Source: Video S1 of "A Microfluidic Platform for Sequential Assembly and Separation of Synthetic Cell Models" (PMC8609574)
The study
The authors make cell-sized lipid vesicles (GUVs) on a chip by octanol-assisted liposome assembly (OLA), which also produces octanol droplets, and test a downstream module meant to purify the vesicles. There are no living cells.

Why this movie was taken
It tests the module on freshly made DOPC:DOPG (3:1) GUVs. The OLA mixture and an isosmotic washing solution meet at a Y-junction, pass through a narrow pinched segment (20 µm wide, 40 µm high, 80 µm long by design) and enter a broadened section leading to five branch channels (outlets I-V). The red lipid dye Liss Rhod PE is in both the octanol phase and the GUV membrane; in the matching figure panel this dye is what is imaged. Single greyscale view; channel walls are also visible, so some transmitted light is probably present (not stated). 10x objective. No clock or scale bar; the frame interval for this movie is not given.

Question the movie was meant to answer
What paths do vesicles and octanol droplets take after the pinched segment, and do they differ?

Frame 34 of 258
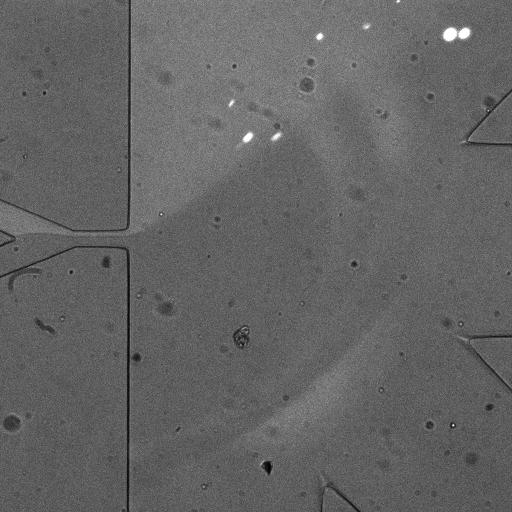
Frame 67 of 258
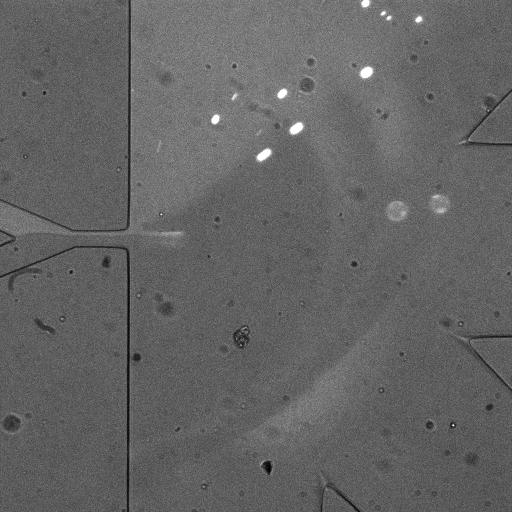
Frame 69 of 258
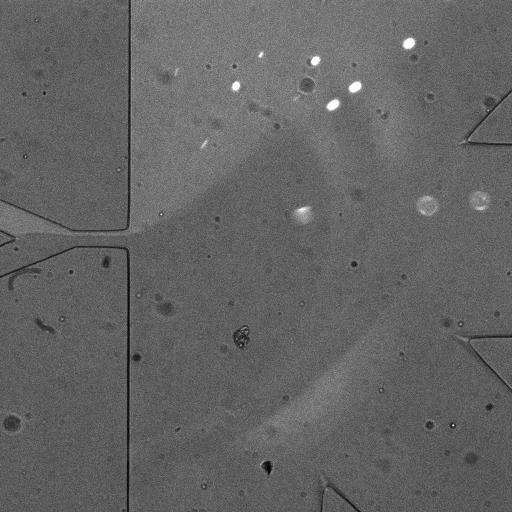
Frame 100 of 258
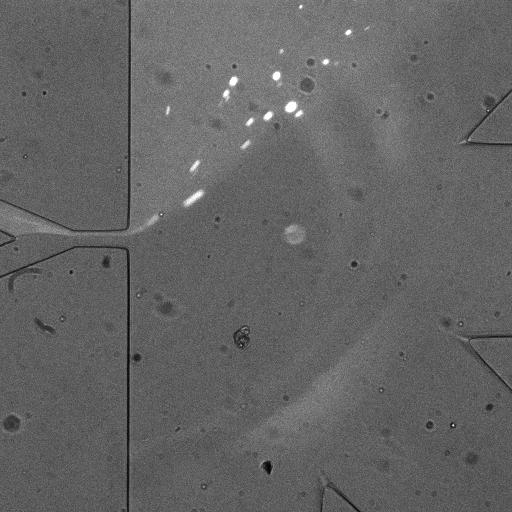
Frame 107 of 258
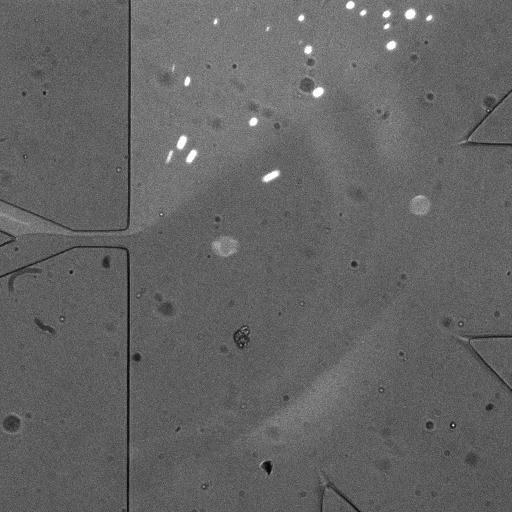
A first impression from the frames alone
A GUV with a bright membrane cap takes a faster, octanol-side track but still enters the vesicle outlet. Seen: this body leaves the pinch as a dim smear with a bright line on its octanol-facing edge (67), becomes a round GUV with a cap on that side (69) and is near the central branch at 74. From 69 to 74 it averages about twice the advance per frame of the seventh and eighth GUVs at comparable distances, and it runs nearer the octanol stream although similar in width. Established: DOPC and DOPG are both fluid, miscible lipids at room temperature, so a stable phase-separated domain is unlikely, while OLA vesicles carry a side octanol pocket before maturing. Inference: the cap is an unshed octanol pocket that changes how the vesicle rides, so the module may fail to reject partly matured vesicles. Only one such vesicle is seen.

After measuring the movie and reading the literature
Small capped vesicle travels fast, but not uniquely
One of nine vesicles, with a bright cap, travels about twice as fast as the others and slightly nearer the oil stream, but another capped vesicle is slow and one small vesicle in a second movie is just as fast, so the cap is not shown to be the cause.

The tests that would decide the cause, vesicle height and an octanol-only dye, cannot be run on these movies, and only two fast vesicles exist. What follows is firm on motion and tentative on cause.

The movie shows fresh lipid vesicles leaving a narrow pinch and fanning out toward five outlets. The first reader's observation holds. One of nine tracked vesicles, the capped one, travels about 2.2 times faster than the others at matched distances (50.5 against 21.5-23.9 px/frame for seven, scaled to one radius; one vesicle seen only at the far edge gave 29.4). It leaves at 17.3 degrees instead of 12.1-13.1. Two vesicles in the same frames keep their normal pace, so it is not a flow surge or dropped frame. It ends in the mouth of the central, vesicle branch. It is not of similar size: after allowing for blur it is about 20 px across, the smallest of nine (others 21.3-23.0).

The proposed cause, an unshed octanol pocket that changes the ride, is less secure. Of three vesicles with a comparably bright patch in some frame, one is fast. In the second movie, which shows lumen dye, one of ten single vesicles is equally fast (50.3) and shifted to the same side, though less. It too is small (18.0 against 22.4-23.1 px), and its oval outline is explained by blur, with no sign of a cap cutting into the lumen. Small size is what both fast bodies demonstrably share.

I lean to a height explanation, at about even odds: ordinary vesicles drag along floor or ceiling, smaller ones ride nearer mid-height. In one slow vesicle the cap returns about every 4.5 frames, near one circumference of travel, as in rolling. The fast vesicle's speed is like that of the three largest octanol droplets. Against this, size does not predict the sideways shift among ordinary vesicles, a vesicle only 1.4 px larger is slow, some fairly large droplets are slow, and the steady cap lies where rolling would not move it. An effect of the cap, alone or through smaller size, is not excluded.

The cap is probably residual octanol: this method makes vesicles with a side octanol pocket. Source Figure S4 already pictures capped vesicles labelled purified, and Figure 2B shows attached droplets, though the text I read does not discuss them. So the practical point, that capped vesicles can reach the vesicle outlet, is visible in the paper. The speed difference within a run is not reported in what I read, and six searches found no paper on it. Tracking many vesicles with both dyes and focus steps would separate size from cap.

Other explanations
1. The octanol pocket itself changes the ride by buoyancy or droplet-like deformation (first reader), about 25%. For: T5 has the brightest, most persistent cap and moves like large octanol droplets. Against: T8 (peak 1251) and T2 (peak 900) have bright patches and are slow; the S2 fast body's lumen is round after blur correction, with no missing segment seen. Not excluded: those patches may be thin while T5's is a thick pocket, and the S2 body may have had an unseen pocket outside the lumen.
2. Cap and smallness linked (a part-matured or partly ruptured vesicle is smaller, and smallness sets the track), about 15%; one case cannot separate it from the size reading.
3. In-plane position on a faster streamline, <5%: about 5 degrees at equal radius should not double a roughly radial flow, and the ratio is constant.
4. Flow surge or dropped frames, <2%: neighbours unaffected.
5. Motion blur makes the cap, <3%: it persists on one side for seven frames.
Separate question, cap identity: a lipid domain or aggregate instead of octanol, about 20-25%; fluid DOPC:DOPG makes a domain unlikely (established), but there is no octanol-only dye.

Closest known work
Nearest: PMC8609574 (source, opened): capped 'purified' GUVs in Fig S4 and small vesicles shifted to outlet II. What is left as new: one capped, small vesicle at about 2.2 times the ordinary speed within a run, and one small fast vesicle in Video S2; cause open.
PMC4735860 (OLA, opened in passages): double emulsions develop a side octanol pocket that splits off within minutes; 4% of liposomes keep minute deposits. Explains a cap, not a fast track.
PMC13102286 (dewetting in flow, opened in passages): partially dewetted vesicles with side oil pockets can persist; octanol is lighter (0.82 versus 1.04 g/mL). No pinched-flow sorting in the passages read.
PMC13014223 (opened in passages): partially dewetted liposomes with residual oil pockets, different solvent.
PMC7322398, PMC11618511, PMC6189964, PMC13597639: abstract openings only, not opened. No paper on speed or track of oil-capped vesicles in pinched-flow fractionation appeared in six searches, which covered titles and abstracts only.

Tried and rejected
Dropped or duplicated frames; flow surge; in-plane streamline difference; size-angle regression, which failed to explain T5's angle; blur as cause of the cap. The S2 fast body was first considered as a lumen cut off by a cap; blur explains its oval shape (elongation about 5 px, predicted 4.8). T5's steady cap was first taken as evidence against rolling; withdrawn, because a patch near the rolling axis stays put. Droplet speeds come from automatic linking with some mislinks (two 'low angle' droplets were fragments at GUV positions); medians by size class are rough. Tests that could not be run: height by focus, octanol-only dye, both dyes in one vesicle, larger numbers.

